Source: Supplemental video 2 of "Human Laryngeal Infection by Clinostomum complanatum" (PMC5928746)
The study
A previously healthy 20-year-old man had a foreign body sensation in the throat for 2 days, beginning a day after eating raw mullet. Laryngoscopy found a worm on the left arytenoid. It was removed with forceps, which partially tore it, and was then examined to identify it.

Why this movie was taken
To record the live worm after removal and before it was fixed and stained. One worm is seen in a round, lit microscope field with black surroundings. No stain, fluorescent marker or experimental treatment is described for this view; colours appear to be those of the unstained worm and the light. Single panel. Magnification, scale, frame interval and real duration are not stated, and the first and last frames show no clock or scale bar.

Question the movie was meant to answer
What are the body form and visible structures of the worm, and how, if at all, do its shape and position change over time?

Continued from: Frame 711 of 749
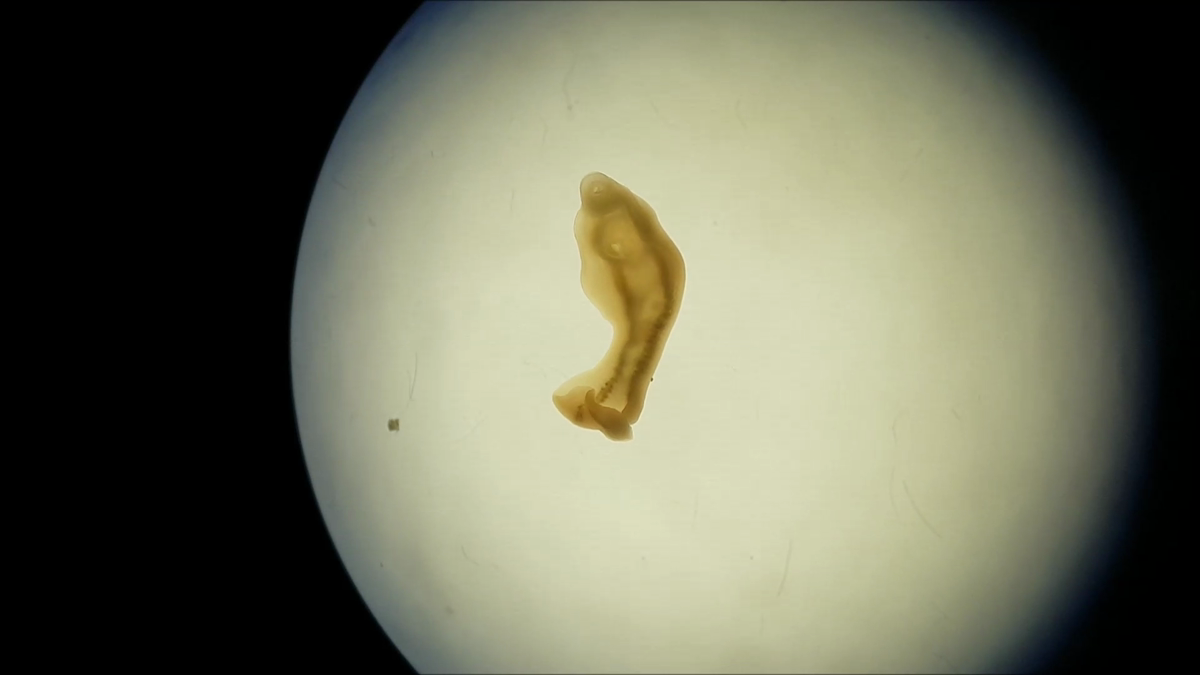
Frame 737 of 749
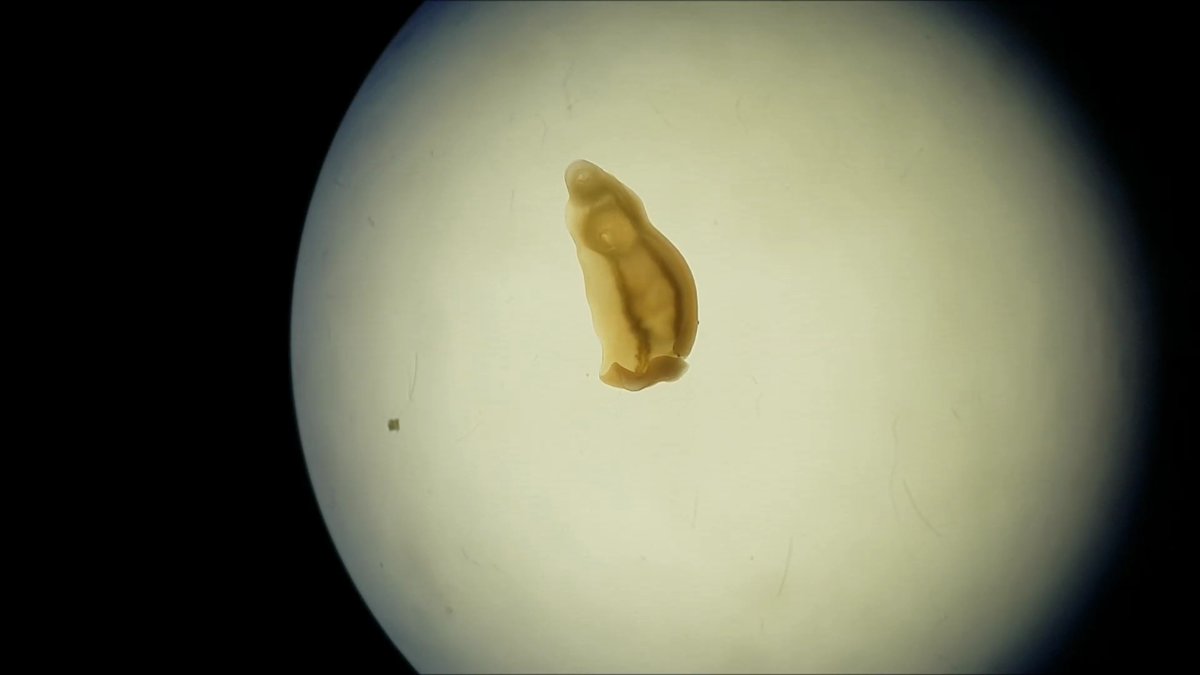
The fluke pulls its rear up beneath itself, at first by deepening the C-bend and then by opening the bend as the hind trunk broadens. The rear advances in one quick hitch, then slows, while the front tip edges steadily forward. Longitudinal muscles of the hind trunk are probably shortening. A speck stuck to the outer flank moves much closer to the level of the ventral sucker, so this is real shortening rather than only a changed outline.

The hind trunk roughly doubles in width and the caeca spread apart, losing much of their beaded look. Circular or transverse muscles there are probably relaxing, unlike in the earlier retraction, which stayed narrow. With both ends ahead of where they were, this is the clearest crawl-like follow-through yet. The sucker shifts only slightly, so it may be gripping, although friction could serve as well.

The tail flap shrinks to a narrow band across the hind end. The rear does not lengthen backward, so the flap has probably contracted or curled tighter rather than opened out.

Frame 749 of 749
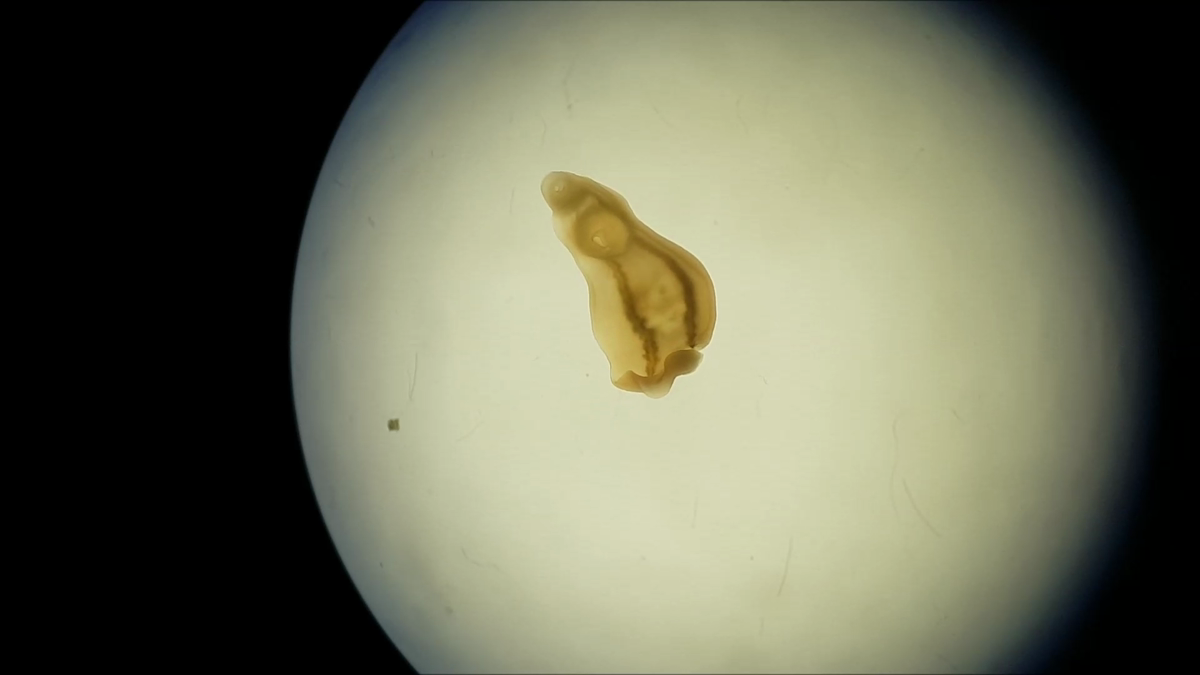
The fluke turns its front toward the flank with the broad hind shoulder while its rear swings the opposite way, both steadily. The ventral sucker shifts little and lies near the pivot. It may be gripping, but a pivoting body would also have a nearly still point. Because the forebody turns more than the trunk, this is bending as well as rotation, probably through longitudinal muscles on the inner side of the neck.

The hind trunk widens further and the caeca spread apart, so its circular or transverse muscles are probably still relaxing. The flattened tissue shows a pale, lobed body between the caeca, which favours the reproductive complex over a thinned or damaged patch. The outer caecum ends abruptly at the notch beside the tail fold, consistent with a tear, although the fold could hide its continuation.

Early on, a small, pale, rounded tip emerges behind the dark fold, so the flap is beginning to loosen slightly. The movie ends with the worm still actively reshaping itself and the crawl-like advance not continued.

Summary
This fluke, probably a clinostomid, works as a muscular hydrostat: circular muscles lengthen it by squeezing a nearly constant volume, while longitudinal muscles shorten, bend or fold it. Times are frame numbers, since real duration is unknown. Despite a notch near the tail, it folded its rear over its ventral face by 63, reopened by 157 and lengthened by 203–217. It bent toward its torn flank by 271, released by 335, bent toward the intact flank by 361, and by 455 had opened its tail and apparently rolled it lengthwise. By 507 the tail had folded again while the forebody stretched into a thin neck; the reach spread into the trunk by 571 as part of the tail unfolded. It turned and rolled through 585–641, then retracted by 687. End to end it was about twice as long at 577 as at 737. After the rear stayed nearly still through most of the reach, it was pulled forward at 711–737, the clearest crawl-like step. At 749 the worm was short, broad and still reshaping. Muscle actions are inferred from shape.

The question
The movie answers the question partly. Behaviour is clear: the living worm lengthens, shortens, bends both ways, rolls and folds (63, 271, 507, 653, 749). Its position shifts only modestly: the ventral sucker ends about a quarter of the starting body length to one side with almost no forward gain, and no sustained crawling or firm sucker grip is shown. Form is fairly clear: a flat, elongate, unsegmented body, a large ventral sucker toward the front (1, 239, 749) and two caeca running rearward (239, 653), with small side pouches when stretched (571). A small anterior ring at 687 and 749 is probably the oral sucker; the shouldered tip (335, 507) suggests a collar. The pale, lobed bodies between the caeca are only tentatively reproductive. Without scale or resolved reproductive organs, species and maturity remain undetermined.

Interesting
1. Front and rear act separately: the neck reaches while much of the tail stays folded (507–571), and flank bends extend far from the tear. Motor control probably is regional and survives local injury; in other flukes the region ahead of the ventral sucker carries the densest extra musculature [PMC4571110]. Fairly sure of the behaviour, less of the control. Compare intact and cut worms, with nerve and muscle staining.

2. The tail folds repeatedly and stays at least partly folded for most of the period after 469, opening from about 589 to 635. This could protect the wound, reflect a response to removal or medium, or be normal posture. The pattern is clear, the cause unknown. Film undamaged worms in warmed physiological medium, then injure some.

3. Two pale areas between the caeca, one with a dark spot and one with a short line, recur whenever the rear is flattened (471–531, 585–641) and look lobed at 749. They are no paler than the intact margin at 585, so damage is not needed to explain them. Their place and pairing suit the tandem testes described in Clinostomum [PMC10877748]; gut contents could still explain the marks. Low to moderate confidence. Staining and serial sections would test this and reveal maturity.

